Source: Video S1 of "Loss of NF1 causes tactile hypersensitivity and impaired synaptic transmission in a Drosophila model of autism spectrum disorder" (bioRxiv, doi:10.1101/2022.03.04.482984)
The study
The authors use Drosophila lacking NF1, the fly counterpart of the human neurofibromatosis type 1 gene, as a model related to autism spectrum disorder. They test how larvae respond to touch and record synaptic transmission at the larval neuromuscular junction.

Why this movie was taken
It is an example of the touch assay in a K33 larva, the isogenic control line for the NF1 P1 mutant; a companion movie shows the mutant. A wall-climbing third-instar larva lies in a 35 mm Silgard dish with 2 ml of water. A steel insect pin (0.1 mm in diameter, cut to about 2 mm), held horizontally in forceps, is pressed down firmly and briefly across the posterior end. The larva is then watched for 10 s; only a full 360° roll counts as a nocifensive response. Single view; no fluorescent marker is mentioned, so the orange colour is not described as a reporter. Frame interval and scale bar are not given, and no clock is visible in the frames seen.

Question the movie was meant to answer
What does a control larva do before, during and after the pin is pressed on its posterior end, and does it roll or not?

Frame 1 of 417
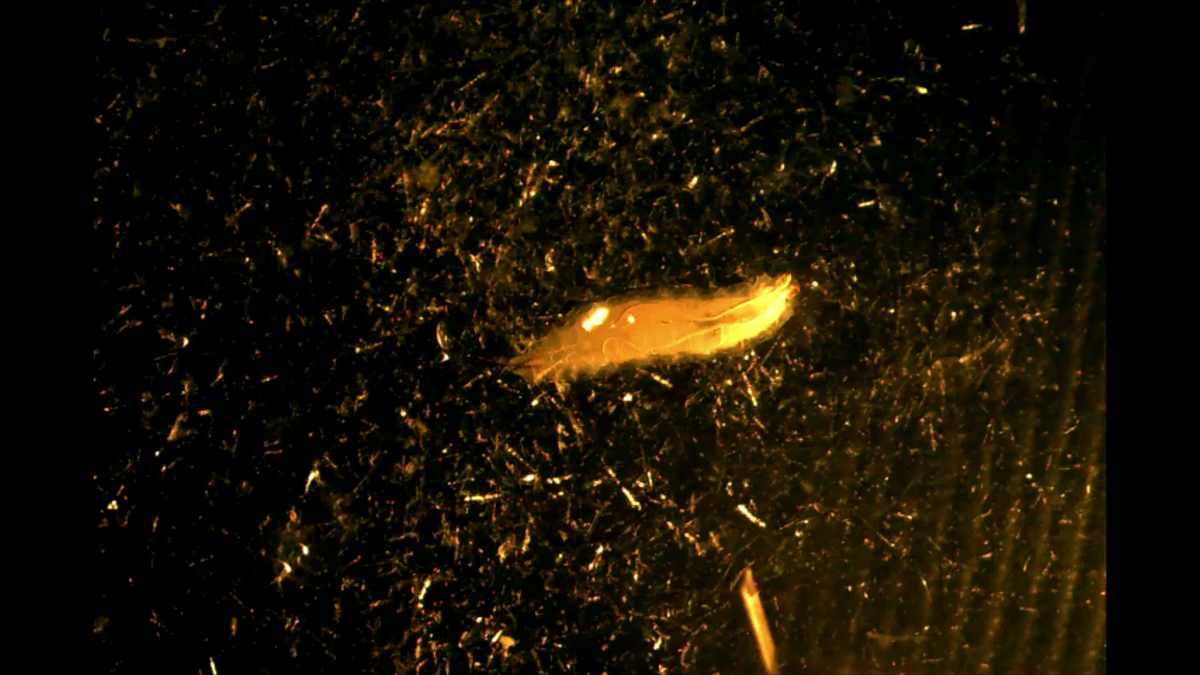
The animal is an intact third-instar larva whose segmented body wall acts as both skin and motor. Sensory neurons tile the epidermis, and their axons run to the ventral nerve cord. There, interneurons weigh the input and drive motor neurons, whose glutamatergic neuromuscular junctions contract the body-wall muscles. In other work on larvae, gentle touch mainly recruits chordotonal and class III dendritic arborization neurons and causes head retraction, pausing or head casts (PMC3748116, PMC9678358). Harsh mechanical force recruits class IV nociceptors, and strong enough activation triggers a C-shaped bend, corkscrew rolling, then fast crawling (PMC5869015). The brief posterior press used here is described as typically innocuous (PMC10198605), so it will test where a control larva, with NF1 intact, sets that boundary. NF1 restrains Ras signalling, so its loss could plausibly shift the gain of this circuit.

For now the larva appears unstimulated, as the tool lies well clear of its body. It is extended with a slight bend, and shows neither the tight C-shape that commonly accompanies rolling nor a strong contraction. The narrow, dark-tipped end is probably the head with its mouth hooks. Two air-filled dorsal tracheal trunks, visible through the translucent cuticle, run toward the opposite end, where paired projections are probably the posterior spiracles. One frame cannot show whether it is crawling or resting.

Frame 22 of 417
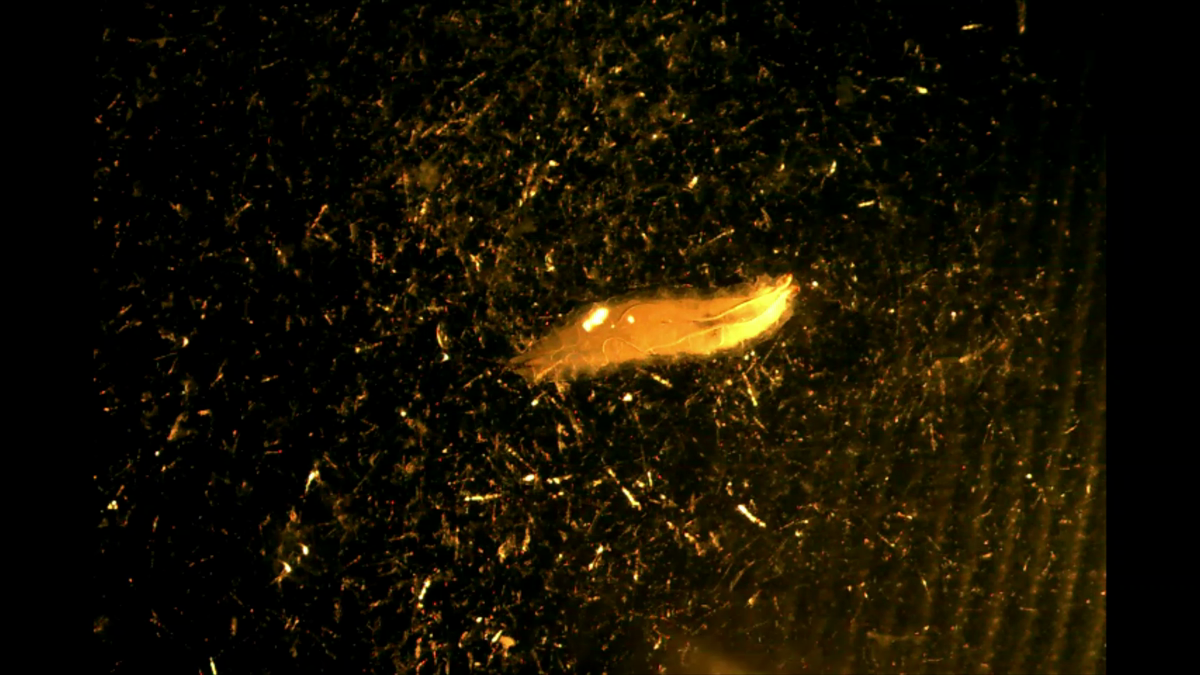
The larva stays still, so its motor circuit is not driving crawling over this interval. Neither end advances, no contraction wave passes along the segments, and the tracheal trunks keep the same slight bend. This answers what the first frame could not: the animal is resting or pausing rather than caught mid-stride. In other work, each stride comes from a wave of motor neuron and muscle activity that passes from segment to segment and would shift the tracheae and gut as it travelled. The frame interval is unknown, so this could be only a brief gap between strides.

The pin has drawn away and blurred near the edge of view, probably lifted for repositioning, and it does not touch the larva here. The stillness is therefore best read as the baseline before the press, not as a freezing response, although contact before the movie began cannot be excluded.

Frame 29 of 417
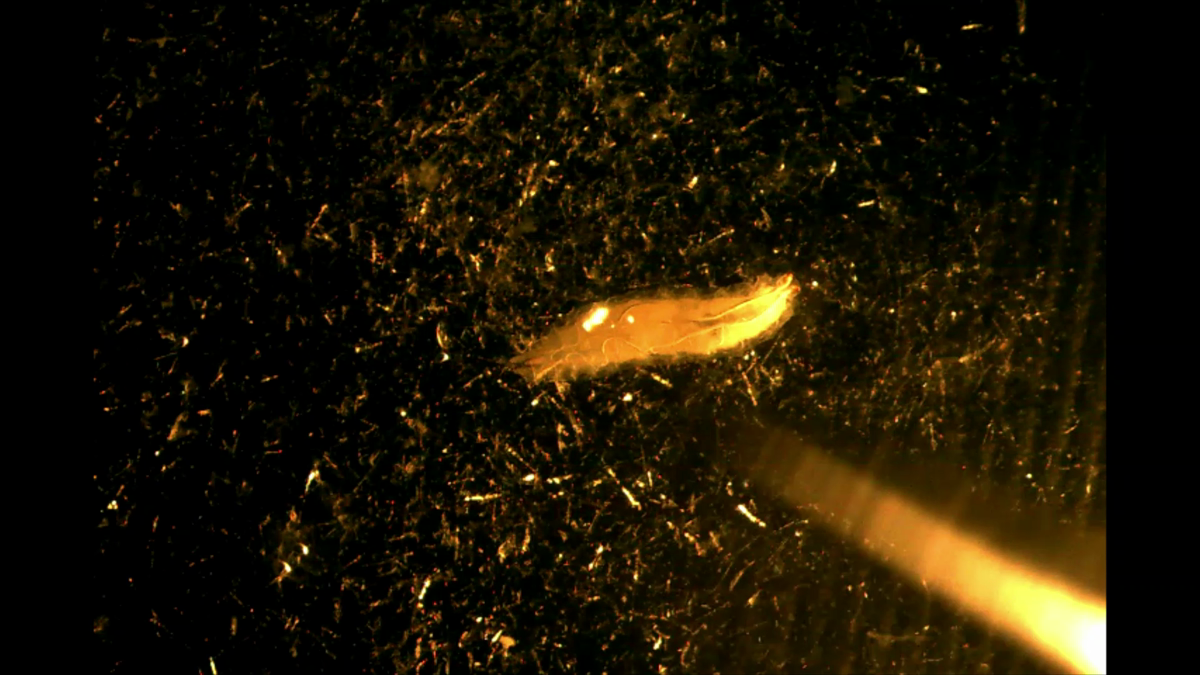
The larva remains at rest as the tool comes in, so nothing about the approach has yet engaged its escape circuit. Both ends hold their places, the tracheal trunks keep their slight bend, and no segment visibly shortens, even though the shaft sweeps in from the side toward the end with the paired projections. That target supports the earlier reading of this end as posterior, since the protocol places the press there.

The shaft is still out of focus and stops short of the cuticle, so it is probably above the animal's plane, and the body wall is not being indented. In other work, chordotonal neurons detect vibration, while Bolwig's organs and class IV neurons sense light. A moving tool could in principle stimulate them through the water or by changing the illumination, but any such input here is too weak to produce visible movement. The resting baseline therefore holds up to the approach, which makes a later reaction easier to attribute to contact.

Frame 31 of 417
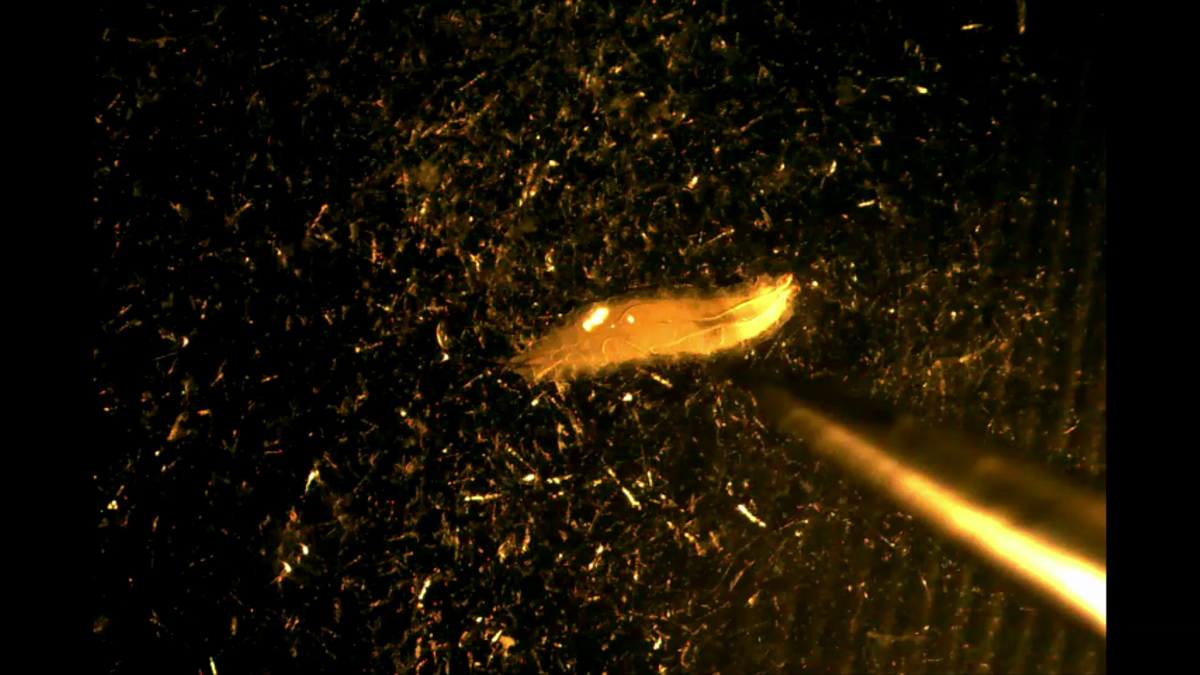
The larva still makes no visible response, even though the tool has now come down close to its plane. The shaft abruptly narrows and sharpens, with its faint tip just short of the posterior flank. The body outline, the tracheal trunks and both ends stay as they were, with no dent or local shortening where the pin is about to land.

This fits a mechanosensory system that has not yet been loaded. In other work, class IV nociceptors respond to harsh force through channels such as Piezo and the DEG/ENaC protein Pickpocket, which open when the body wall is strained. Water pushed ahead of the descending pin could stir the more sensitive chordotonal neurons, but if it does, that input has not produced movement. The step is so recent that a delayed reaction cannot be ruled out, so only the next moments can separate a response to the approach from one to contact.

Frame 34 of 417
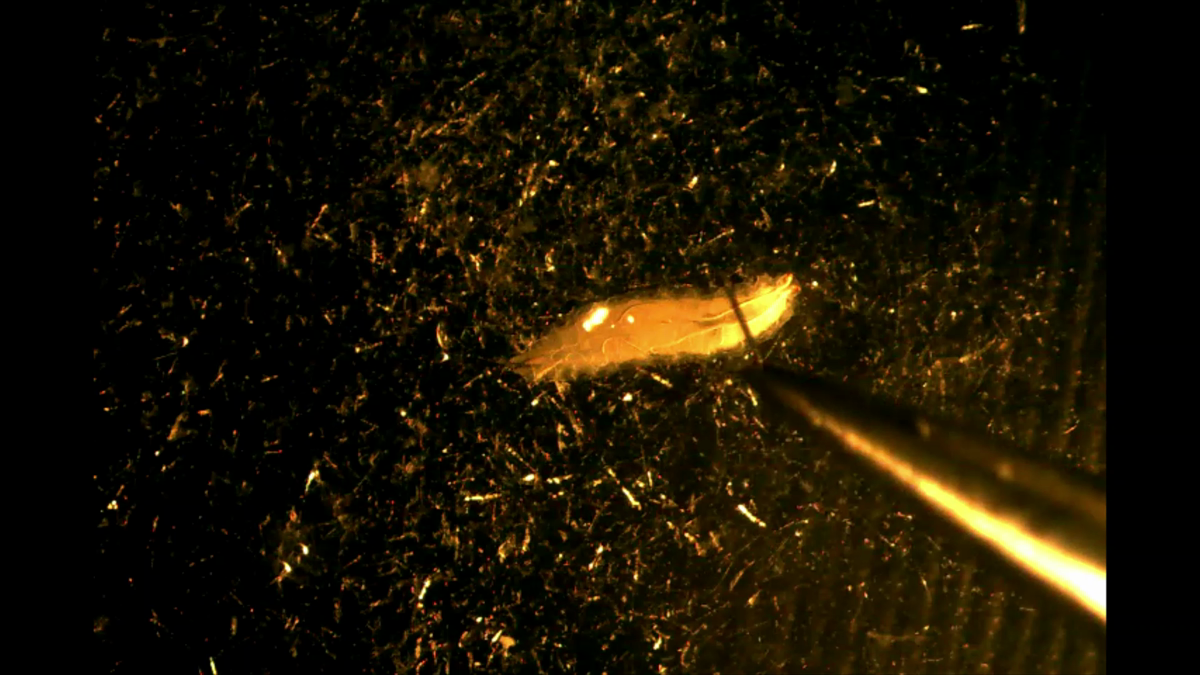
The larva stays at rest with the pin poised over its tail, so its touch circuit has probably received no direct contact yet. In a single abrupt step the 0.1 mm pin comes into focus as a thin dark line across the body, a little under a fifth of its length in front of the spiracles. The thick shaft that earlier notes treated as the pin is therefore the forceps, so the pin may already have been hovering out of focus over the larva.

The pin is probably still above the water. No glint or ripple marks the surface around it, the tracheal trunks run on either side without a kink, and the outline is not pinched. The epidermal sensory endings beneath it are therefore probably still unstrained. Head, mid-body and tail all hold their places and no C-bend forms, which fits a motor circuit with nothing yet to answer. The approach itself still triggered no escape.

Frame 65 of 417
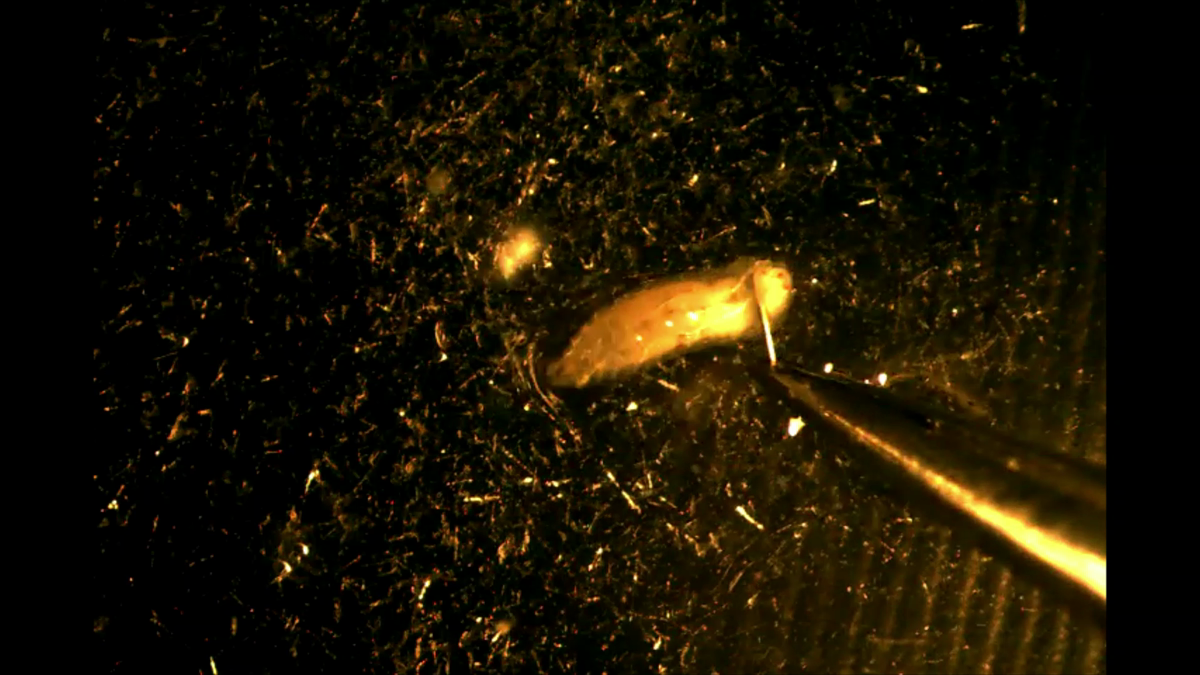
The larva is now under firm load and has shortened, its first visible response. The tool first shifted along the tail without denting the animal, then broke the water surface and pressed down. The pin now pinches the posterior body wall, leaving a rounded lobe of tail behind it, while the head pulls back toward the pin and the body loses roughly an eighth of its length. Because the far end moves, longitudinal body-wall muscles are probably contracting. Compression, drag by the pin and the dimpled water surface, which shifts nearby debris by up to about 3% of body length, could contribute.

In other work, touch and vibration make larvae retract the head, and chordotonal neurons are needed for a normal hunch to mechanical stimuli (PMC3748116). The shortening resembles that milder response more than the C-bend that opens an escape roll. The larva stayed still until the pin entered the water, so its response is tied to entry and pressing.

Strain under the pin probably activates class IV nociceptors along with gentle-touch neurons. The tracheal trunks are no longer clear, which could reflect slight body rotation or the distorted water surface, so no roll is established while the pin holds the tail.

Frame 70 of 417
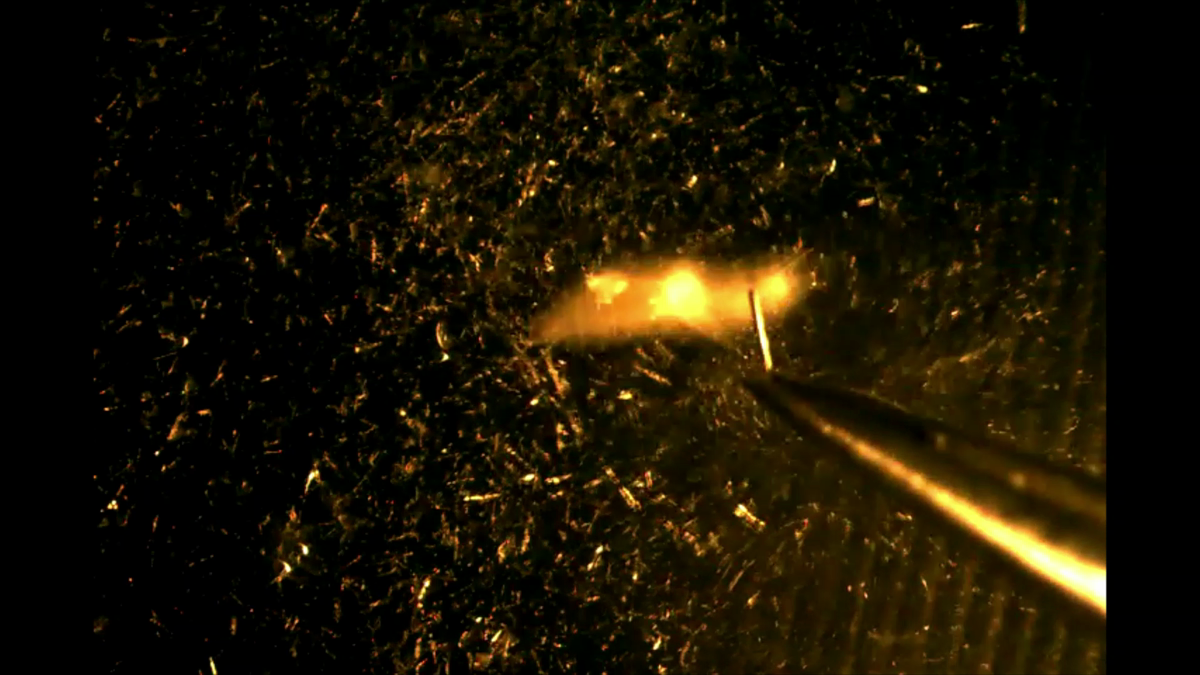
The larva's tail is being released, and the body recovers a little of its length while its front half swings sideways, without a visible escape. The pin, which had pinched right across the posterior segments, now overlies only part of the body's width. The rounded tail lobe tapers again, with fine projections near its tip that are probably the posterior spiracles. Elastic recoil of the cuticle and hemolymph returning to the compressed segments probably contribute to the lengthening, along with relaxation of the body-wall muscles.

The head now lies about 7% of body length to one side of its resting place, away from the tool. Debris beside it is almost back where it began, so this is a real displacement and not just refraction. Muscles could have swung the front half, or the pin and the recoiling water could have dragged it. The body itself is too blurred for the tracheae to show rotation.

No C-bend or roll is visible. In other work, nociceptor firing can drive rolling after a brief press ends, so the period after release is the real test.

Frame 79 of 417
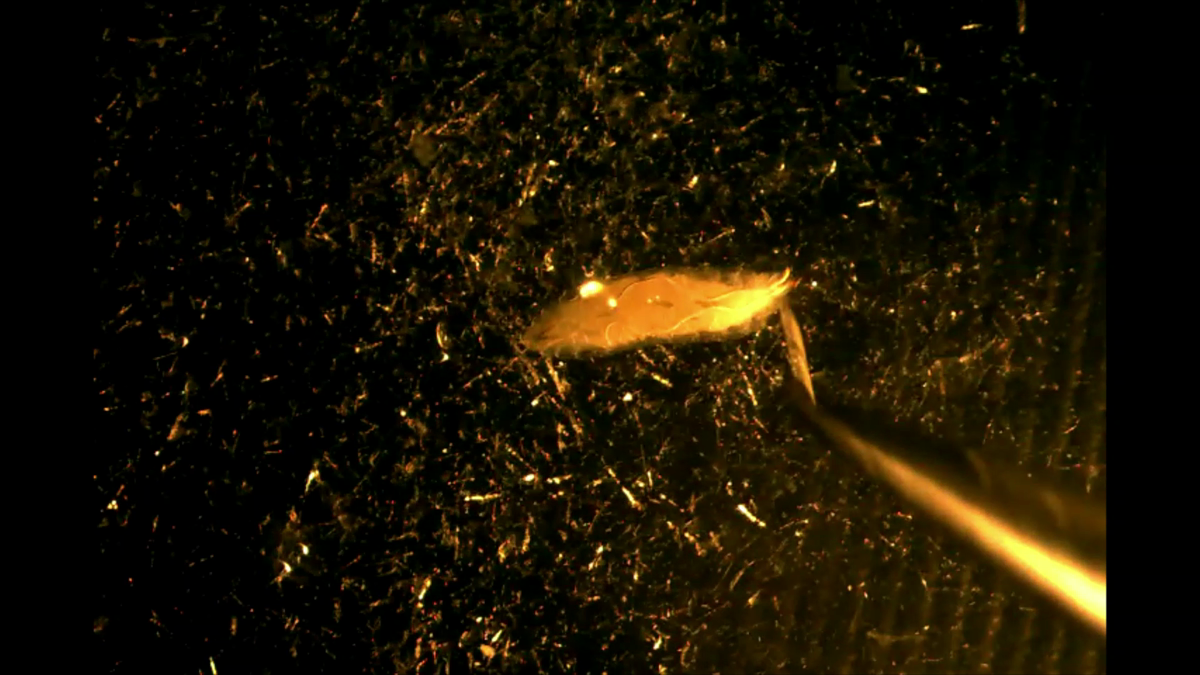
The larva is now essentially free of the pin but stays shortened and quiet, so the press has not launched an immediate roll. The pin slides off the tail, first to its edge and then out of focus beside it, while the head holds its place and the body keeps a plump spindle shape without a C-bend. It remains almost a tenth shorter than at rest, and its front half keeps the sideways shift it gained during release.

As the view clears, the two dorsal tracheal trunks reappear as wavy lines converging on the spiracles. They are probably more folded than at rest because the segments around them are shorter. Longitudinal muscles still held contracted would explain this, with incomplete elastic recovery another possibility.

The same pair of loops flanks the midline as before the press, at nearly the same positions across the body, so the larva has made no lasting turn about its long axis. A brief turn and return during the blurred press is not excluded, but a full roll there is unlikely. Class IV input may have ended with the load or stayed below the rolling threshold, and delayed rolling remains possible.

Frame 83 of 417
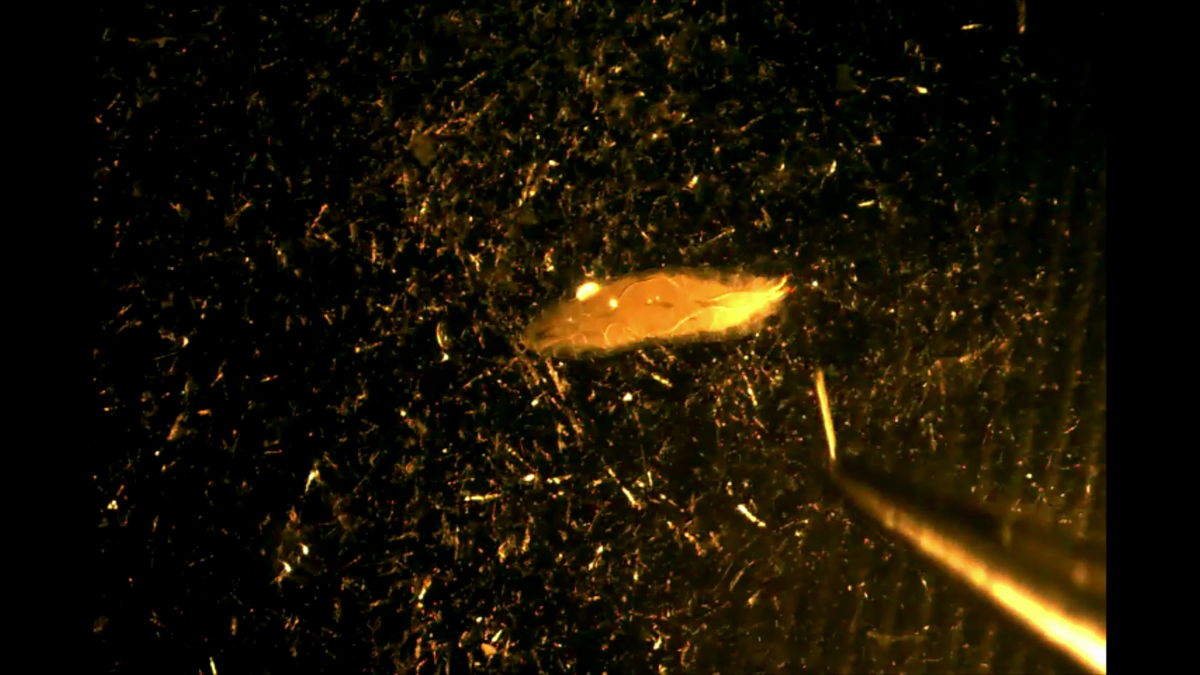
The larva stays shortened and still after the pin has left it, so its body-wall muscles are starting neither a roll nor an escape crawl. A clear gap now separates the pin from the tail, yet the head holds its place, the body keeps its plump spindle shape and the folded, probably tracheal, lines still converge on the spiracles. Only the spiracle tip settles slightly, which could be passive as the tool and the disturbed water withdraw.

With the load gone, the shortening cannot be continued compression. Sustained longitudinal muscle contraction, perhaps maintained by motor neurons after the touch, remains the likelier reading, though slow elastic recovery is possible over so few frames. Any later movement would have to come from lingering sensory firing or activity persisting in the nerve cord, not from fresh contact. The internal landmarks show no progressive turn, but the observation period has only just begun.

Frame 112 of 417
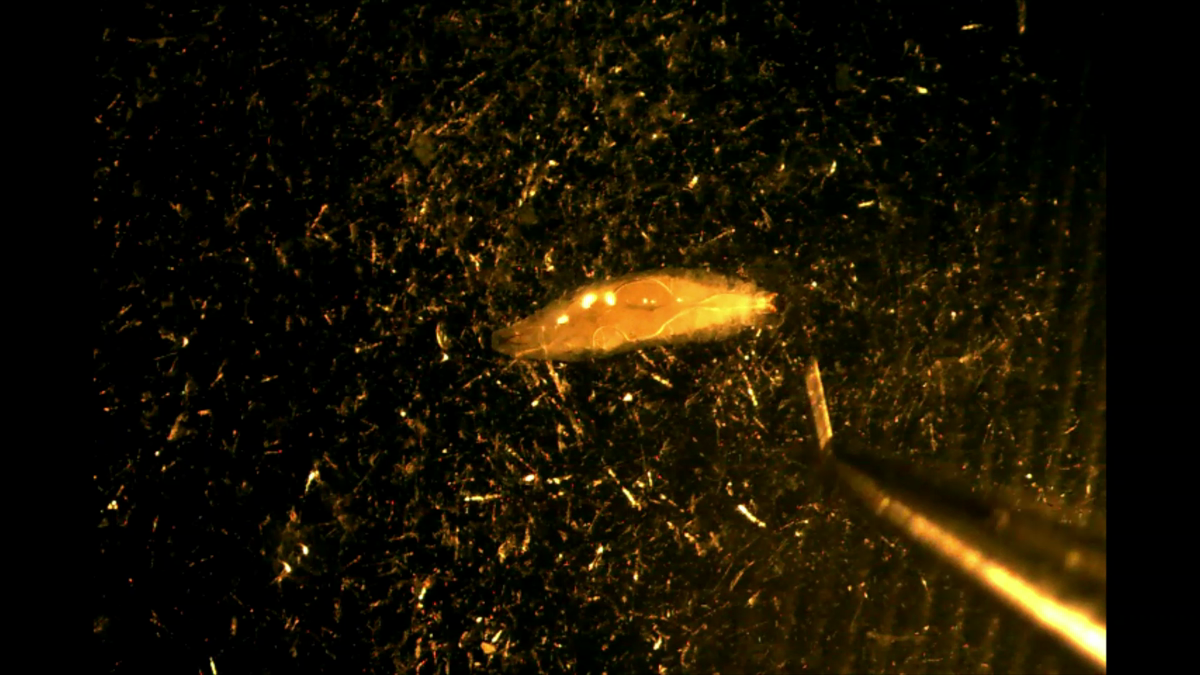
The larva starts moving again, re-extending its body headward rather than rolling. After a brief hold, the whole animal begins to shift at once. The head then pushes forward by about a tenth of body length and slows, while the mid-body and tail follow by less than half as far, so the body lengthens by a little under a tenth and the front narrows to a point. Muscles that were holding the segments short are probably relaxing, while circumferential muscles may squeeze hemolymph forward to extend the head. Because the tail also advances and its spiracles swing sideways toward the tool's side, simple elastic recoil seems a less complete explanation.

This is not yet a clear escape crawl. In other work, a stride has a piston phase in which head and tail move together at nearly constant length, and a wave of contraction that travels headward (PMC9199175). Here the ends start together, but the head outruns the tail, the body lengthens and no travelling wave is visible. The tracheal loops keep their arrangement with no progressive turn, and no C-bend forms. The pin stays clear of the body, so the movement reflects recovery or self-generated motor output, and rolling drive still appears below threshold.

